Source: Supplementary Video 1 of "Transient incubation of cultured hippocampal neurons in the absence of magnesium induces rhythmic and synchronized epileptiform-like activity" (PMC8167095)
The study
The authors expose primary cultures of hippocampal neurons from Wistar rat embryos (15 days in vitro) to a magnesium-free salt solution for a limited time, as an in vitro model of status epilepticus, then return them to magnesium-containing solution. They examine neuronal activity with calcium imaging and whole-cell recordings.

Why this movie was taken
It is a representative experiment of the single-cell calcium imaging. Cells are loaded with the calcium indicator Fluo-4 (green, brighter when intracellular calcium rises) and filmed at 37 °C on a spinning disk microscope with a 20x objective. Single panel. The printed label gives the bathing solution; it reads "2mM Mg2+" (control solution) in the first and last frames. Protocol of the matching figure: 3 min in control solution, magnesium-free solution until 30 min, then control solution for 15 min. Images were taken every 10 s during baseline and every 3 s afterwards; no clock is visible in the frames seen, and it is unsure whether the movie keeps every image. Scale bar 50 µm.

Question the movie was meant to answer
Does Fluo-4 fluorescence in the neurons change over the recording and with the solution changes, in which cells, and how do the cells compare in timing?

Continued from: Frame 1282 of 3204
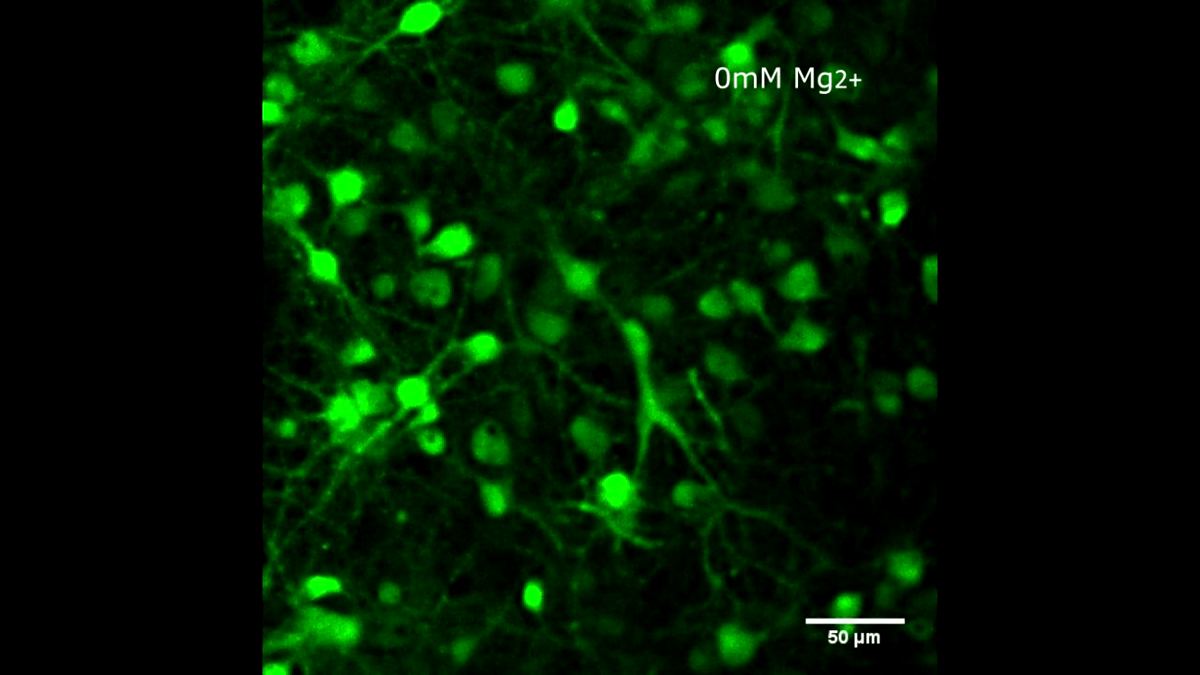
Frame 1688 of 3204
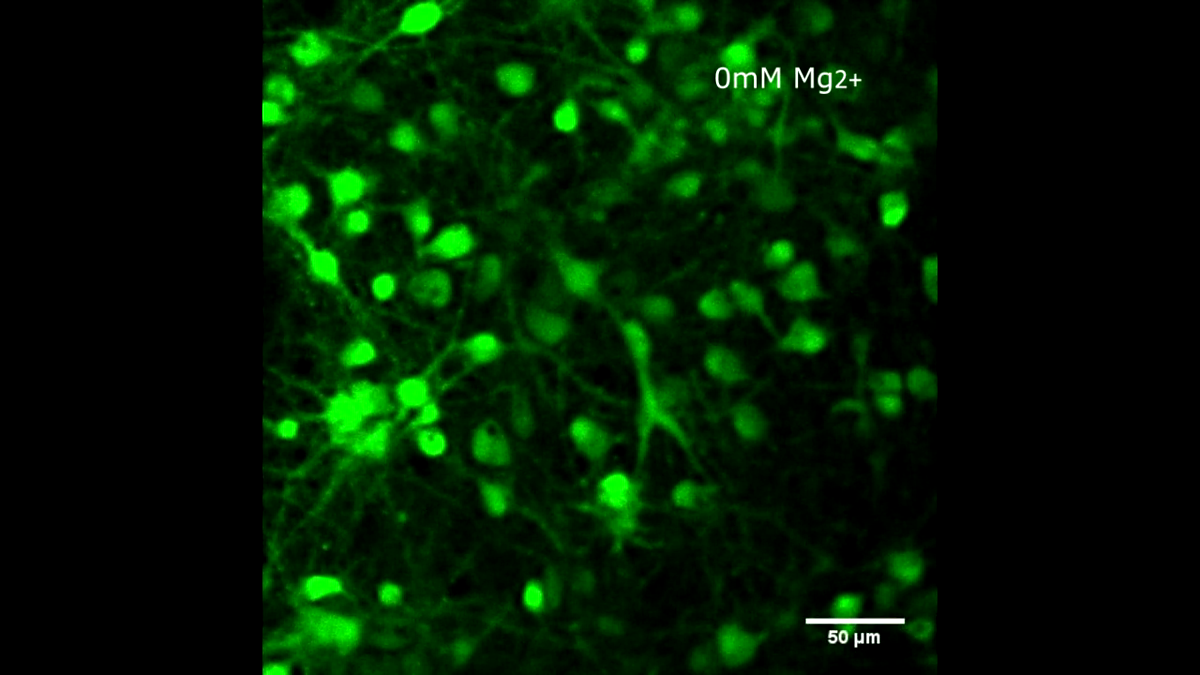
The network is now cycling steadily between rest and shared volleys, still without Mg²⁺, and largely the same neurons take part each time. Three volleys begin in this interval, about 1.8 to 2.1 min apart. The two round cells near the teardrop cell, the overlapping pair, the lower-left cells and the lower part of the clump rise strongly in each, and the first two fade within about 20–30 s; the third is just starting as the interval ends. Between peaks the round cells return to a plateau about 1.5 to 3.5 times their control signal, so neurons clear each volley but not the raised floor, probably while vesicles refill and K⁺ currents fade. A larger pale cell beside one of those responders rises only slightly, perhaps because it is weakly connected or glial.

After the first two volleys, beaded branches near the stellate cell and forked neuron and the arbor below it light up about 6–14 s behind the cell bodies, and the branches beneath the persistently bright cell about 5–6 s behind. This again fits delayed astrocyte release. The small body wedged beside the bright cell falls between volleys but less completely than its neighbours, so its raised signal reflects slow clearance, not complete failure.

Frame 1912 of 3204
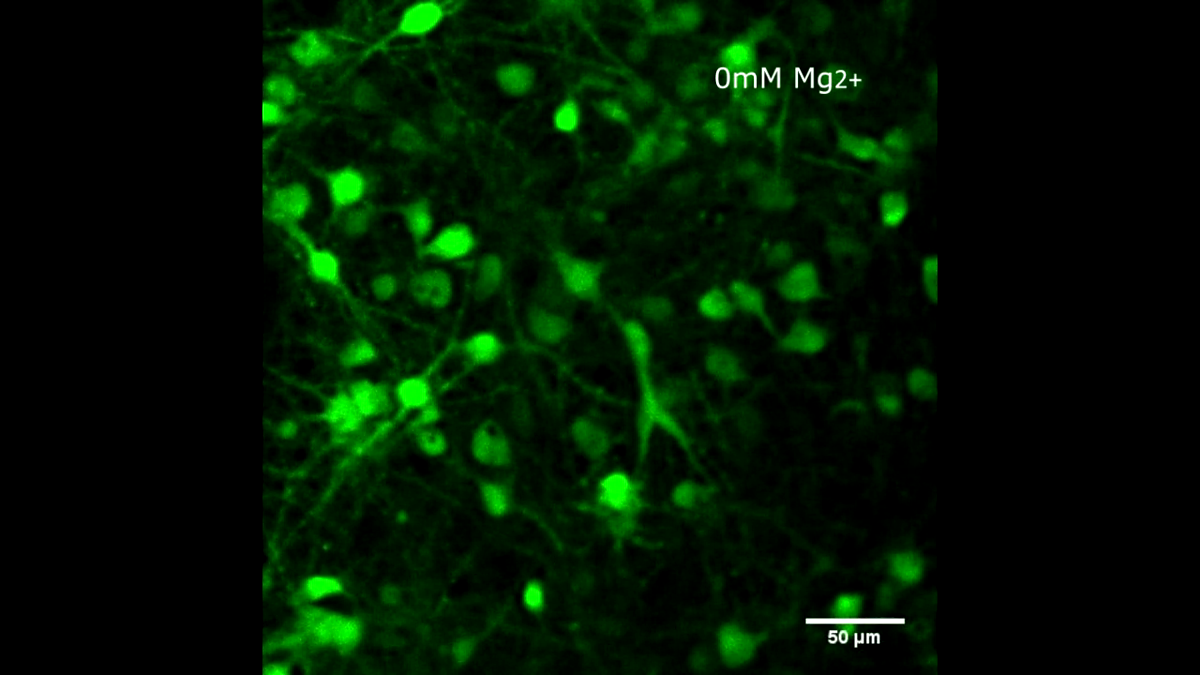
The network completes another cycle without Mg²⁺: the volley seen last time clears within about 30 s, neurons stay low for roughly 1.5 min, then fire together again about 2 min after the first peak and are low within another 30 s or so. The second peak nearly repeats the first. The two round cells near the teardrop cell, those around the clump and the clump's lower part all return, while the pale neighbour rises only slightly. Such stable membership suggests that fixed wiring and excitability choose the participants, with vesicle refilling and fading K⁺ currents probably setting the wait. These responders return to the same plateau each time, still above their control signal, which argues against runaway calcium overload in them.

Fine processes follow other timing. The branches beneath the persistently bright cell and the arbor below the forked neuron trail the cell bodies by about 6–8 s. A thin process above the tapering neuron on the right stays lit through the quiet period, and a straight one near the upper-right cells appears with the second volley and persists. Slow astrocyte store release fits both, though local dendritic entry remains possible. The persistently bright cell stays high and the forked neuron steady, both apparently uncoupled from the volleys.

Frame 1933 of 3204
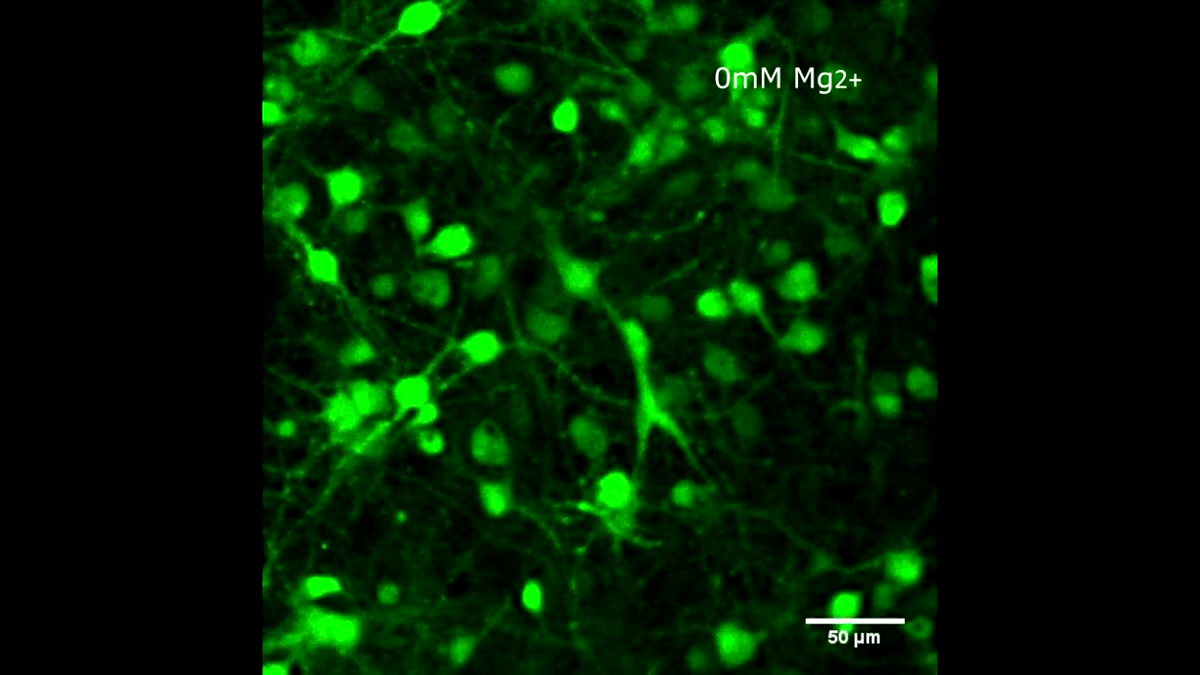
The network fires another shared volley without Mg²⁺, only about 75 s after the last one began, and it is unusually short: calcium jumps within about 5 s in the two round cells near the teardrop cell, in those around the clump and in the clump's lower part, then falls most of the way to its earlier level within roughly 10 s. The same neurons lead again while their pale neighbour barely changes, which supports stable membership, with recurrent glutamate release probably starting the volley. K⁺ currents and vesicle depletion could end it, but the near-blackout in between may mark a disturbance of the dish that cut it short. That blackout hits responders and non-responders alike, so it reflects lost focus or illumination, not calcium loss.

As the round cells recover, the branches beneath the persistently bright cell light up, the same lag that suggests astrocyte store release. The forked neuron, stellate cell and many beaded neurites also end brighter, but the whole field brightens by nearly half at the same moment, so returning illumination or focus explains much of this. The two round cells near the teardrop cell stay low, so this is not a new volley.

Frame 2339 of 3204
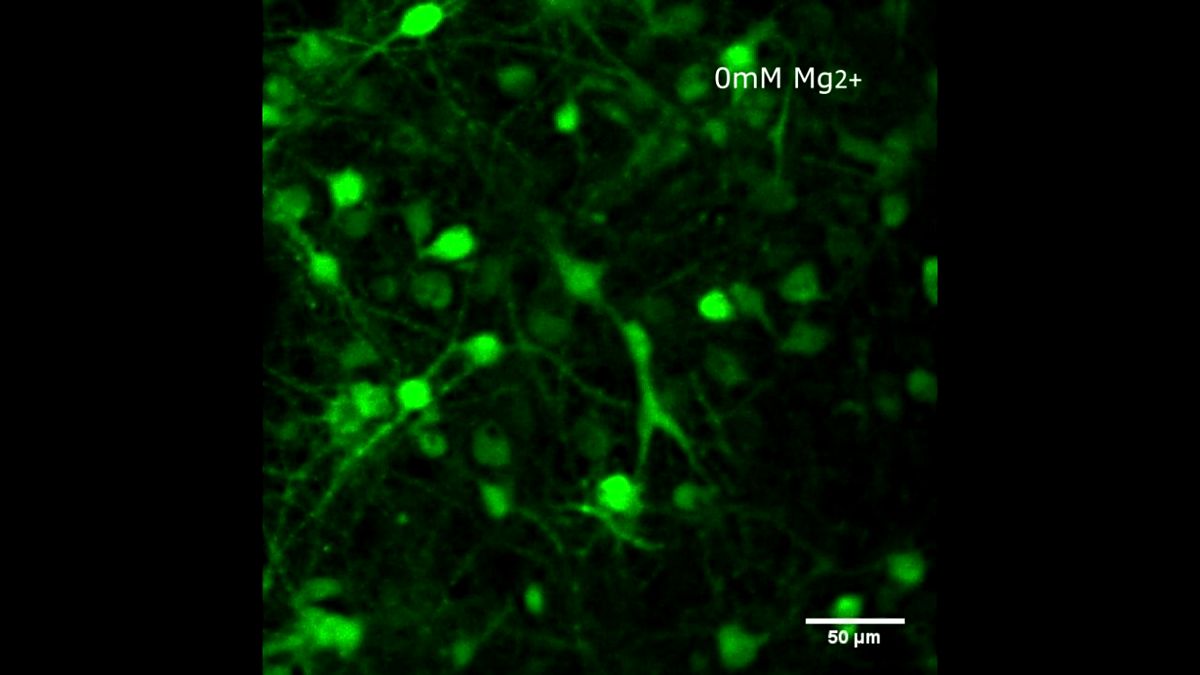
The network stops firing volleys for more than 5 min, still labelled Mg²⁺-free. For about the first 25 s the whole field flickers in brightness, the forked neuron and stellate cell included, while the two round cells near the teardrop cell only fall; this is illumination or focus settling, not a volley. Then no shared rise appears in any image, at about 5 s spacing. Small round neurons, the lower-left cells and the clump also lose the raised plateau they have held since the first discharge: most of the fall takes 1–2 min, and several round cells end close to their control signal. The oval cell well below the persistently bright cell, saturated until now, recovers slowly too.

Losing volleys and plateau together suggests that sustained excitation has ceased, perhaps through transmitter depletion, NMDA receptor inactivation or lasting K⁺ currents. The dish may also have been disturbed at the blackout, and Mg²⁺ returning earlier than the label says would look the same.

The forked neuron and stellate cell hold steady, so bleaching or focus alone cannot explain the fall. One round cell right of the forked neuron stays bright while its touching neighbour dims. Branches beneath the persistently bright cell light up twice, and those above the stellate cell once, while neurons are silent, which fits spontaneous astrocyte store release.

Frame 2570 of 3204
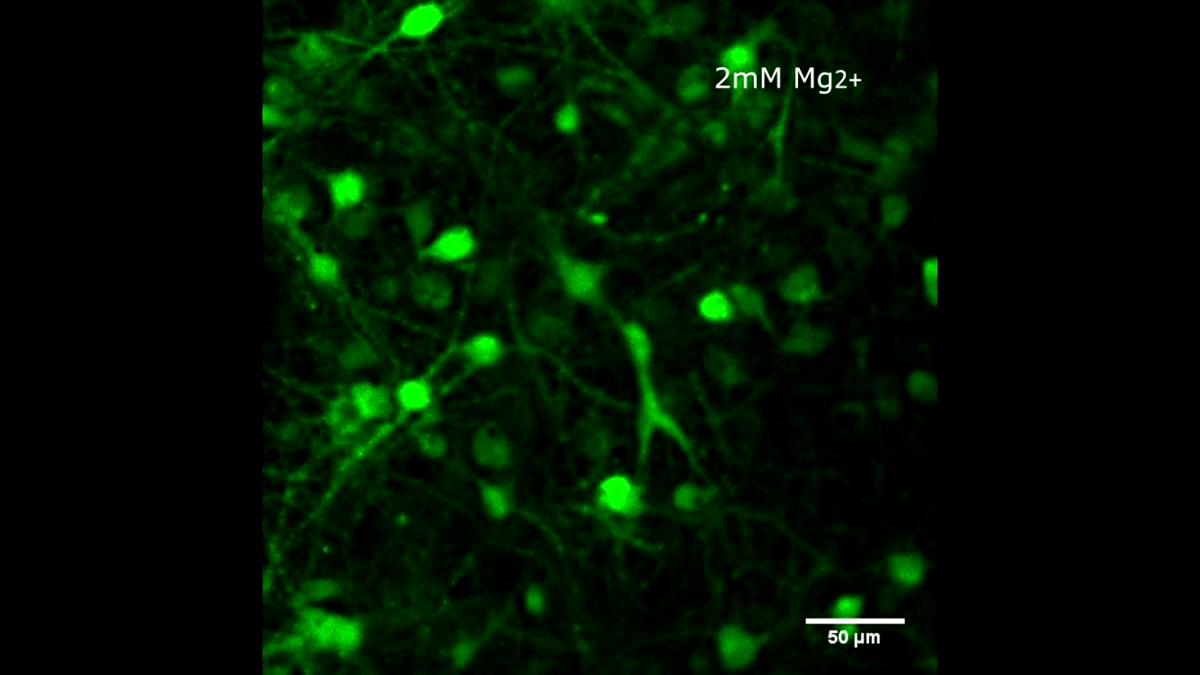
Mg²⁺ is back at 2 mM by the end, so NMDA receptors should again be plugged near resting voltage, but the neurons were already quiet before the switch. Over about 3 min, small round cells, the clump and the tapering neuron hold low calcium, and no volley appears in images about 5 s apart, closely enough spaced to catch one of the usual length. The round cells now sit near their control signal from the start of the experiment. The low signal therefore cannot be credited to Mg²⁺; the test is whether volleys stay absent from here on.

The persistently bright cell and the bright round cell right of the forked neuron do not drop, so restored block has not quickly reversed their high signal, whether from calcium or dye loading. A small round cell just right of the persistently bright one flickers and drifts upward on its own.

Branches beneath the persistently bright cell fade early. Later the arbor below the forked neuron lights up alone, and at the end a beaded process above the stellate cell does the same, while cell bodies stay low. Astrocyte store release would not need open NMDA receptors and fits this; flow from the solution change could have triggered the last one, but a missed volley is unlikely.

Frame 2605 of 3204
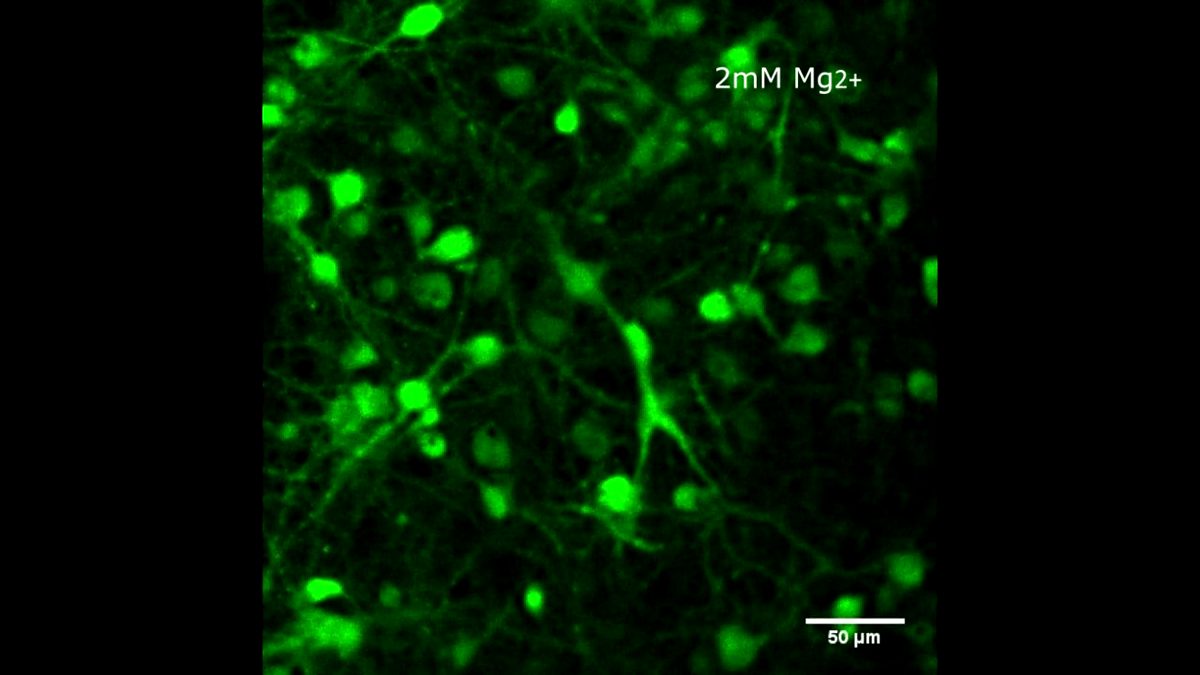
The network fires a shared volley within about 10 s of the label's return to 2 mM Mg²⁺, its first in roughly 9 min, so restoring the block has not silenced it. Small round neurons gain calcium together within a few seconds, to about four to seven times their resting signal; the clump follows 3–4 s later, and most fall back steeply by the end. AMPA receptors can drive recurrent firing without NMDA receptors, and strong depolarization relieves the Mg²⁺ block. Incomplete solution exchange could also explain it, as could synapses strengthened during the Mg²⁺-free period or mechanical disturbance from the exchange; the control baseline showed no comparable volley. The pale neighbour joins clearly this time, nearly doubling its signal.

A few cells, including the small body wedged beside the bright cell and one above the lower-left cluster, recover only partly. Branches beneath the persistently bright cell and the arbor below the forked neuron now rise in almost the same image as the round cells, so the lag seen before has shrunk. The forked neuron itself rises about 10 s later and remains raised while the stellate cell stays flat, so this is a real calcium change rather than focus, and its different timing makes it uncertain that the arbor belongs to it.

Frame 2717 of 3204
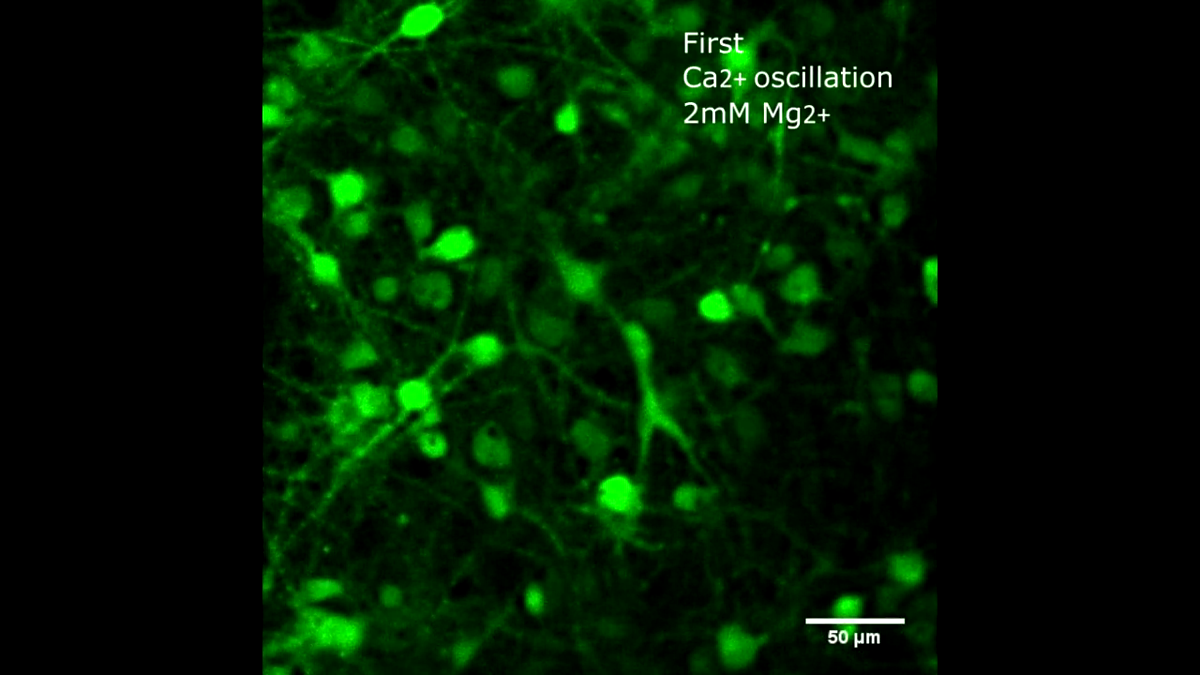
The neurons clear the last volley, rest, and then start to fire together again in 2 mM Mg²⁺. Calcium in most round cells is low within about 15 s, including the small wedged body and the cell above the lower-left cluster, so their partial recovery was only slow clearance. After roughly another minute of low signal, round cells across the field and the clump rise together, including several that had nearly faded from view. AMPA receptors, with NMDA receptors unblocked by depolarization, could drive this.

The printed label calls this the first calcium oscillation in 2 mM Mg²⁺, so I was too quick to credit the previous volley to fully restored Mg²⁺; it may reflect incomplete exchange, or the authors may define oscillations differently.

The forked neuron and its arbor decline more gradually and barely respond now, while branches beneath the persistently bright cell stay dim. Cell bodies thus lead again, consistent with a delayed glial response, though none is yet visible here.

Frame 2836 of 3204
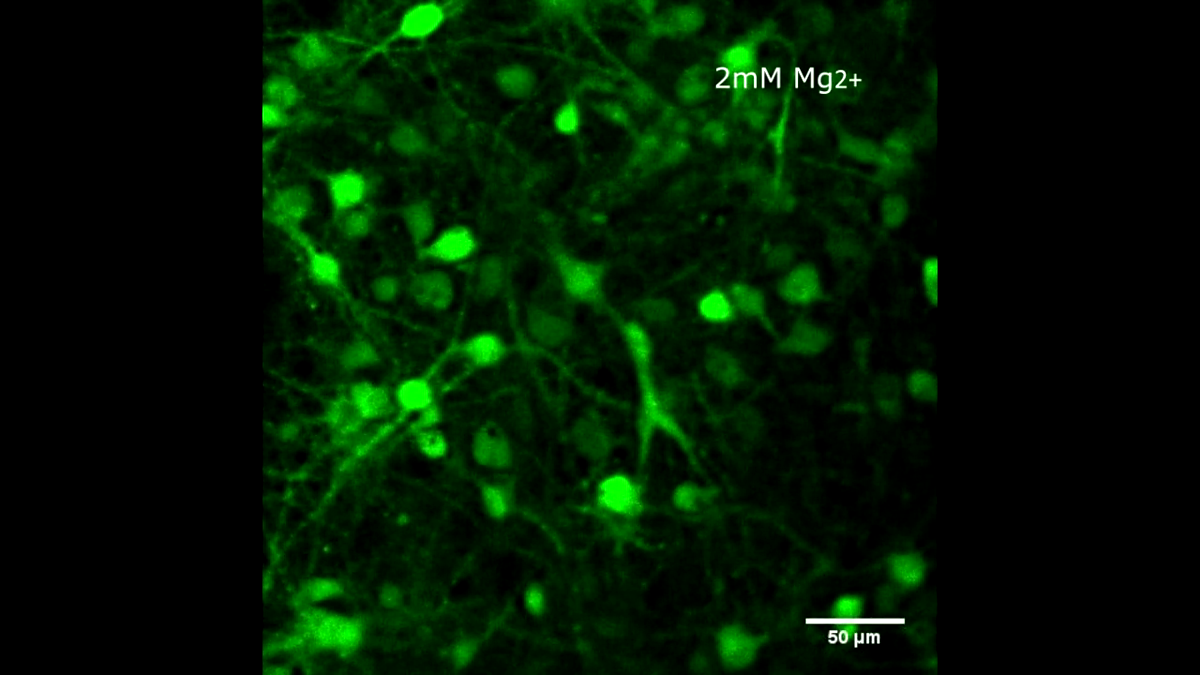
The network completes the volley it had begun and recovers, still in 2 mM Mg²⁺, so the onset seen last time did grow into full synchronous firing. Small round cells across the field, the wedged body, the clump and cells toward the lower-left cluster rise strongly within roughly 10 s, and the pale neighbour joins too, gaining most of its own resting signal again. Most are low after another 15–20 s, ease further, and stay low for close to a minute. Several then rise modestly together at the end, probably the start of another volley about 1.5 min after the last began. AMPA-driven recurrent firing, perhaps with strengthened synapses, could sustain this, with vesicle refilling and fading K⁺ currents setting the wait.

The fine processes no longer behave alike. Branches beneath the persistently bright cell rise in the same image as the round cells, whereas the arbor below the forked neuron and the beaded process beside it follow about 5 s later. A delayed glial response still fits the later ones, but the prompt branches could be dendrites, or glia that respond faster to a stronger volley. A thin process near the upper-right cells brightens with the volley and keeps its raised signal through the quiet period.

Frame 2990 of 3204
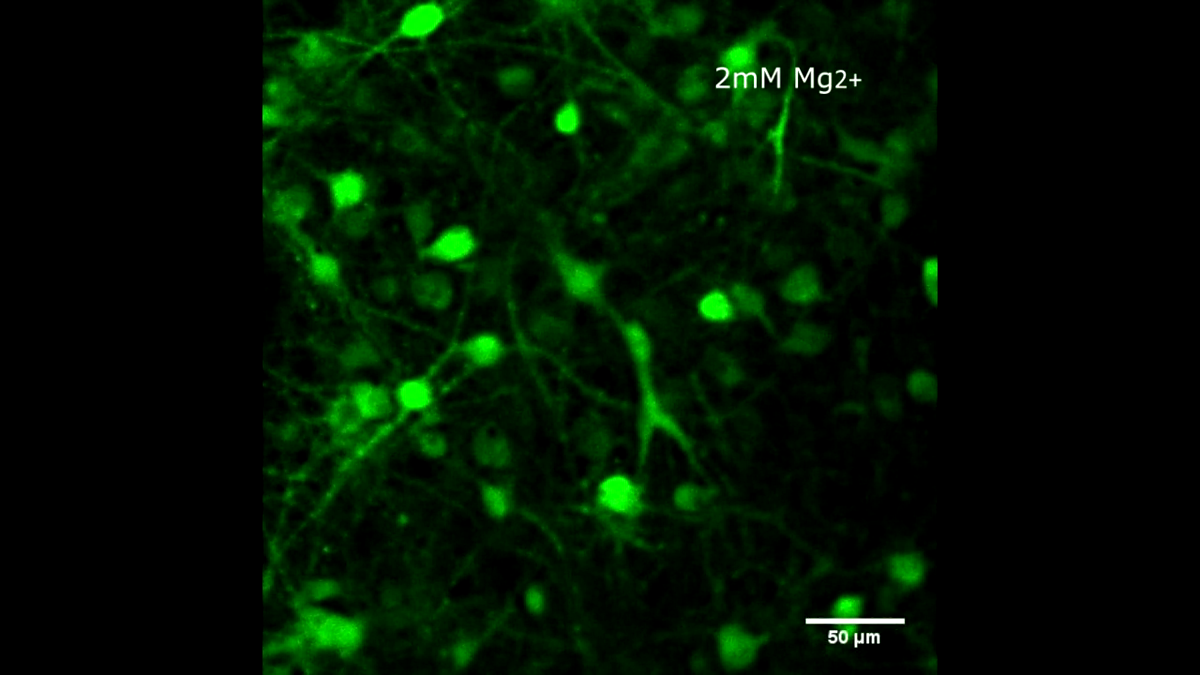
The network completes another shared volley in 2 mM Mg²⁺ and then rests, so the modest rise seen last time was a real onset; the label counts it as the second calcium oscillation. About 20 s on, many small round cells are already dimming, while the upper-right cells, the lower-left cluster and the small cell beside it are brighter. Neurons therefore differ in how long they fire or how fast they clear calcium. By about 40 s most are low, and they stay low or ease slightly for over a minute. Restored Mg²⁺ permits recurrent volleys, but none occurs in this rest. Slow vesicle refilling and lingering K⁺ currents could explain the wait.

The branches beneath the persistently bright cell rise together with the round cells, while the arbor below the forked neuron and the beaded process beside it come on about 5 s later; all fade within tens of seconds. The thin upper-right process, which has stepped up with each recent volley, and a straight one beside it stay lit while cell bodies are quiet. Delayed, lasting signals fit glial store release, though slow dendritic entry could look alike, and the prompt branches do not require it. The forked neuron again changes little.

